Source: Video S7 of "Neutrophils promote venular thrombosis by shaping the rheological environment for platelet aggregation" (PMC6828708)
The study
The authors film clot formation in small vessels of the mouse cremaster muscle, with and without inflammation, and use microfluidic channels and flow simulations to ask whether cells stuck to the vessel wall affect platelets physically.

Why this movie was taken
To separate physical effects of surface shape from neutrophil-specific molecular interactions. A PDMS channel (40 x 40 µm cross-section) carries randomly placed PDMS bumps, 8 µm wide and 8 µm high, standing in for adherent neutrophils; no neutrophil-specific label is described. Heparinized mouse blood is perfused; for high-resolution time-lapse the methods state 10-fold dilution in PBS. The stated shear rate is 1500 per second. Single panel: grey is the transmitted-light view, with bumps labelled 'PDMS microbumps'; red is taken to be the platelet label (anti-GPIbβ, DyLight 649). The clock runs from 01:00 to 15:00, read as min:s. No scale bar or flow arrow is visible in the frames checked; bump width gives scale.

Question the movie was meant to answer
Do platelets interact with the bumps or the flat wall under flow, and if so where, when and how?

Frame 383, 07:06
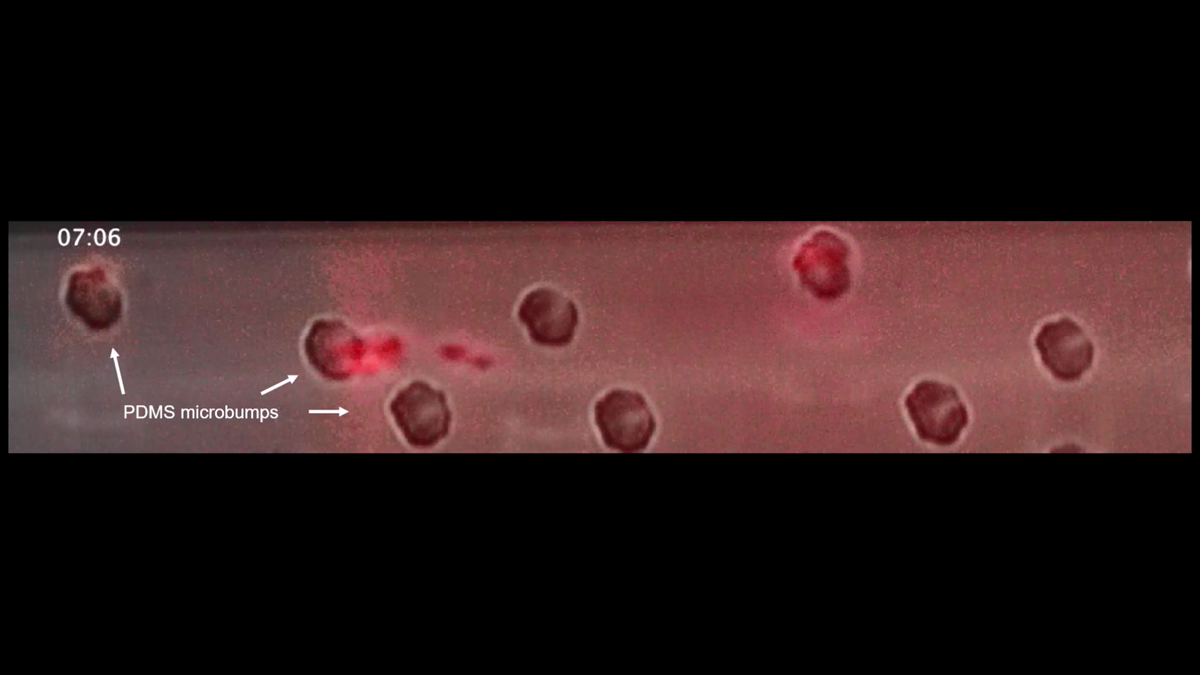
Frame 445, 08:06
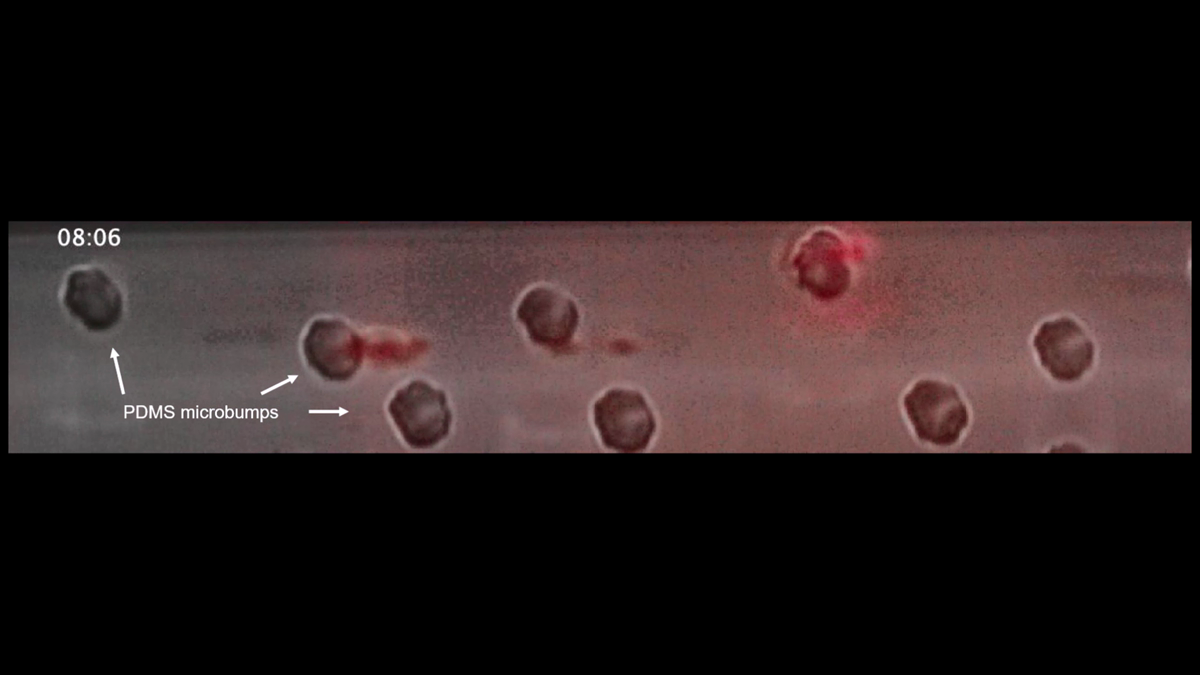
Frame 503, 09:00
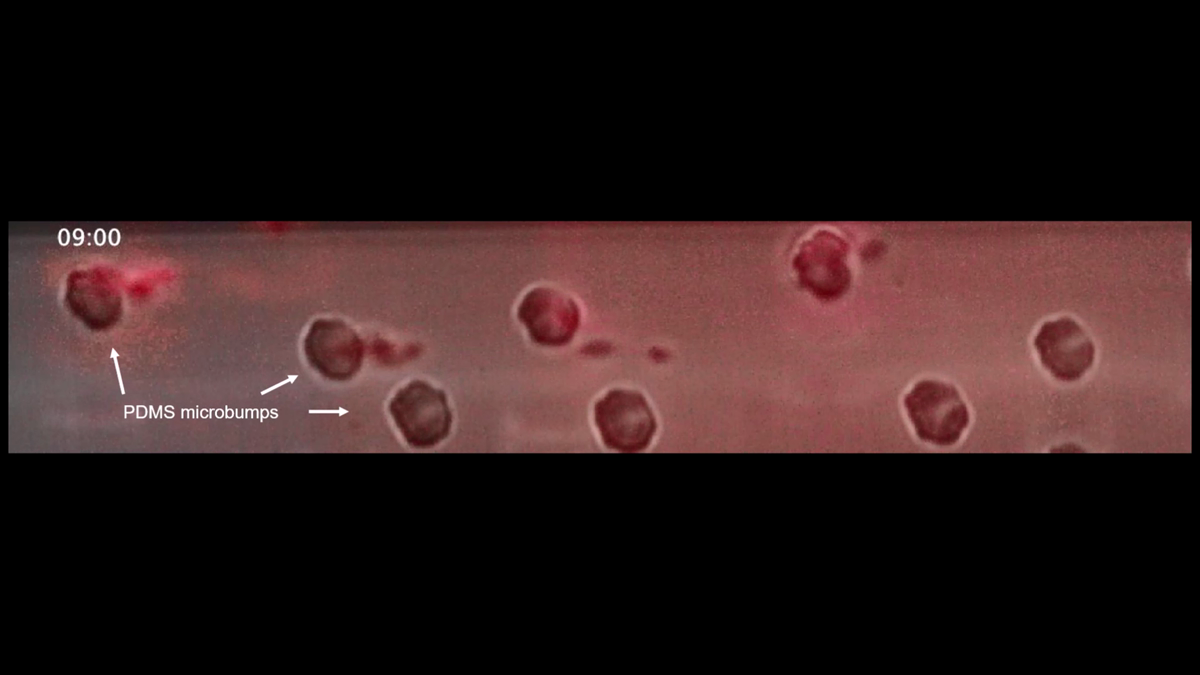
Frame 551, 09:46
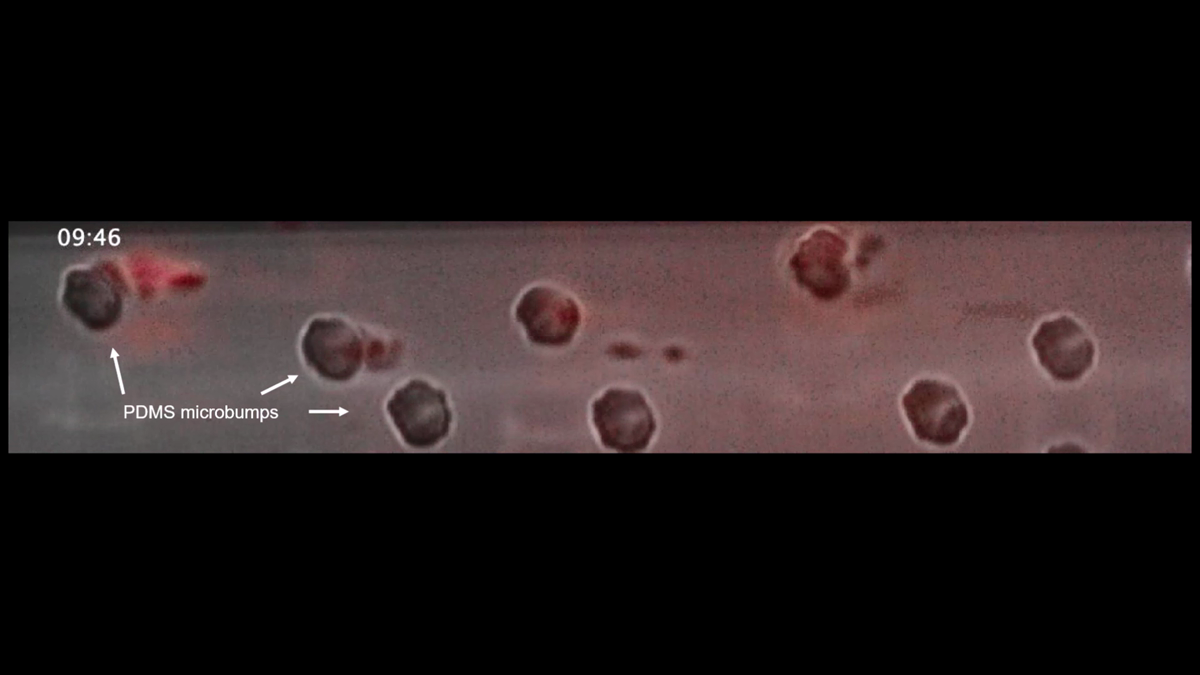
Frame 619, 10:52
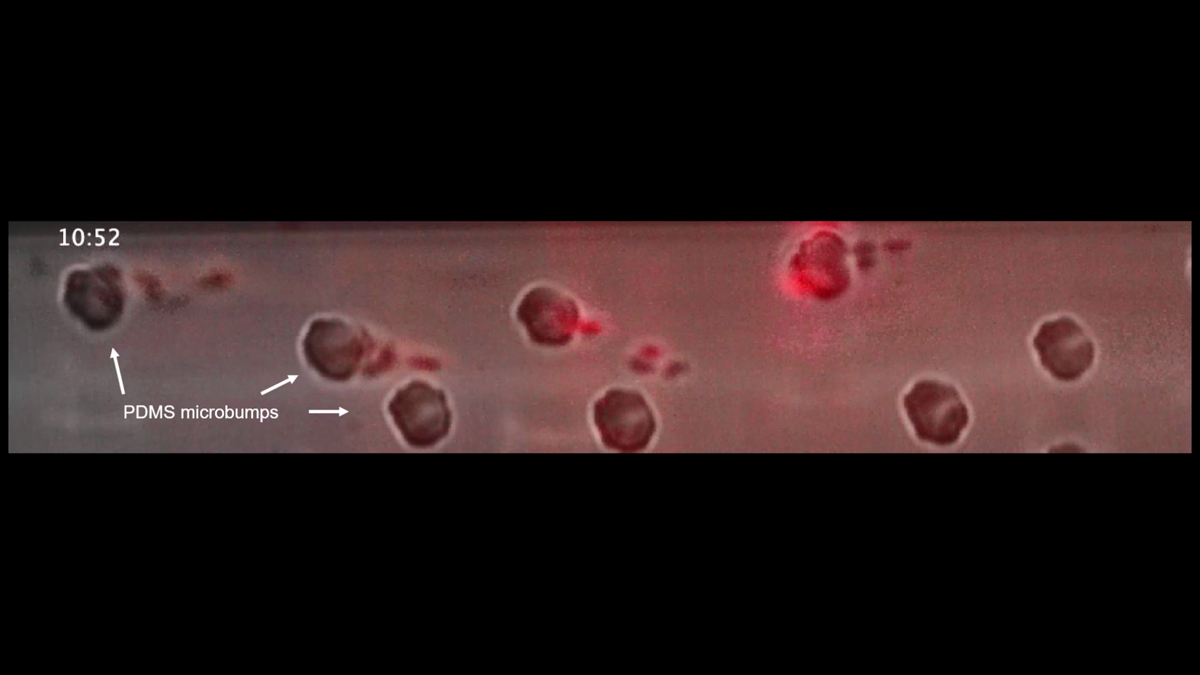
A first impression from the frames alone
Lee-side preference is too strong for slow flow alone, because flow around such bumps should be nearly fore-aft symmetric. Seen: every lasting tail grows from the same face of its bump, and upstream patches (side-wall bump, 10:52) move or vanish. Known: at the stated 1500 per second, fluid near an 8 µm bump top moves at roughly 10 mm/s, so the Reynolds number at bump scale is about 0.1. Flow is then close to Stokes flow, with equally slow pockets upstream and downstream and no strong one-sided wake. Inference: the asymmetry probably arises after contact. Drag pulls upstream platelets over the bump, while lee platelets stay attached and pay out tethers behind it. This challenges my summary's explanation of longer lee contact through slow flow. Cell collisions or deformation could also break the symmetry.

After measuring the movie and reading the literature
Platelets pile up behind bumps, mostly by creeping
Platelets gather behind tiny bumps on 4 of 4 platelet-bearing bumps although a flow calculation gives nearly equal speeds before and behind; most new patches (28 of 35) then creep downstream, whereas a preference for landing on the rear face could not be shown.

What could not be tested comes first. Real images are about 2 s apart (up to 3.8 s), so a landing cannot be told from a fast slide over an 8 µm bump; no beads or flow reversal exist; and two tests went against simple stories. Upstream patches did not clearly disappear faster than lee patches (four cases), and the apparent lee preference of landings vanished in clean events on the bump itself: 5 downstream, 2 central, 3 upstream.

The observation stands for deposits. On 4 of 4 platelet-bearing bumps, red label over frames 297-881 is stronger on the downstream half, and lasting tails hang downstream; four bare bumps in the field show nothing comparable. The side-wall bump is the weakest case, upstream-brighter in a fifth of frames.

The physics premise also stands, for a model bump. Calculated flow speeds before and behind differ by 1% at Reynolds number 0.1, unchanged in a longer channel and near a side wall, while the same measure finds 10% at 1 and 23% at 3. A published simulation of a thrombus bump had already found symmetric slow zones without cells (PMC3788741). A slow wake present only behind the bump is therefore an unlikely starting cause.

The inference that asymmetry arises after contact is partly supported. New patches crept downstream in 28 of 35 cases within about 8 s, and in 18 of 22 without repeat arrivals; 4 of those 22 moved upstream, and one upstream patch stayed where it was and faded. The step is small, a median of about 0.5 µm, and haze can shift centroids. Of 35 arrivals, 28 were first seen downstream, but most peaked beyond the bump, where tails could have caught them. Three first landings on bare bumps lay 0.9 to 2.6 µm past the centre, consistent with capture on the top, too few to prove a bias.

Cause is untested. The account that fits best is capture on the top, drag downstream, and tethered retention in the lee. The source says this: central capture, migration to the downstream face, tethers in the wake. Its own simulation shows symmetric platelet speed but closest approach just past the crest, leaving a lee-biased capture possible but unsupported here. Figures S4 and S5 do not address it.

So this is a mostly reported, physically expected behaviour in one film. What is new is small: per-patch counts. Fast imaging of fresh bumps with reversed flow would decide between landing and sliding.

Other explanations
1. Capture itself biased to the lee shoulder, about 20%. For: 28/4/3 first-visible positions; three bare-bump first landings past centre; the source's simulated tumbling platelet comes closest just past the crest, at about 23 µm with the bump centred at 20 µm. Against: on-bump clean count 5/2/3; sub-2-4 s sliding not excluded.
2. Self-amplification by existing tails: surely contributes later (most downstream arrivals peak off the bump); as main cause about 10%; cannot explain first landings.
3. Red-cell collisions breaking symmetry, about 5%. For: PMC3788741, up to 10% path difference with red cells, about 1% without. Against: blood for such time-lapse was diluted 10-fold.
4. Slower or recirculating flow only in the lee at the start, about 2%. Against; holds for the model bump only, and growing deposits change the shape.
5. Artefact (haze, lensing, residual drift), about 3% for the deposits. Against: bare bumps null, upstream patches detectable, tails also dark in grey. Haze does contaminate small centroid shifts, so creep is less secure than deposits.

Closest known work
Nearest: PMC6828708 (source, opened): same movie, same central capture, migration and lee tethering; differs in having no per-face counts.
PMC3788741 (passages opened): simulated thrombus bump; slow zones directly upstream and downstream, near-wall speed symmetric without cells, trajectories reversible to about 1% without and 10% with red cells. Same physical argument; differs in geometry and does not follow adhered platelets.
PMC3806794 (passages opened): aggregates begin downstream of a micro-contraction at Re 0.78 before any vortex is seen. Same lee preference; different geometry.
PMC4928115 (abstract only): rear tethers in rolling neutrophils; related only.
Left as new: only the per-patch counts here (28 of 35 creeping downstream; on-bump landings 5/2/3 clean).

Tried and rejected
Lee-biased landing, my earlier reading, was weakened: 28/4/3 overall falls to 11/4/3 on the bump and 5/2/3 in clean on-bump events. The earlier hand-read 29 of 33 creep count is replaced by local tracking, 28 of 35. Retention by face: inconclusive (4 upstream cases, bleaching, repeat arrivals). 'Upstream' red on a lower bump was spill from the second bump. Flow speed from streaks not attempted: exposure unknown. Six literature searches before the first draft plus the two in that last round found nothing nearer than PMC3788741.

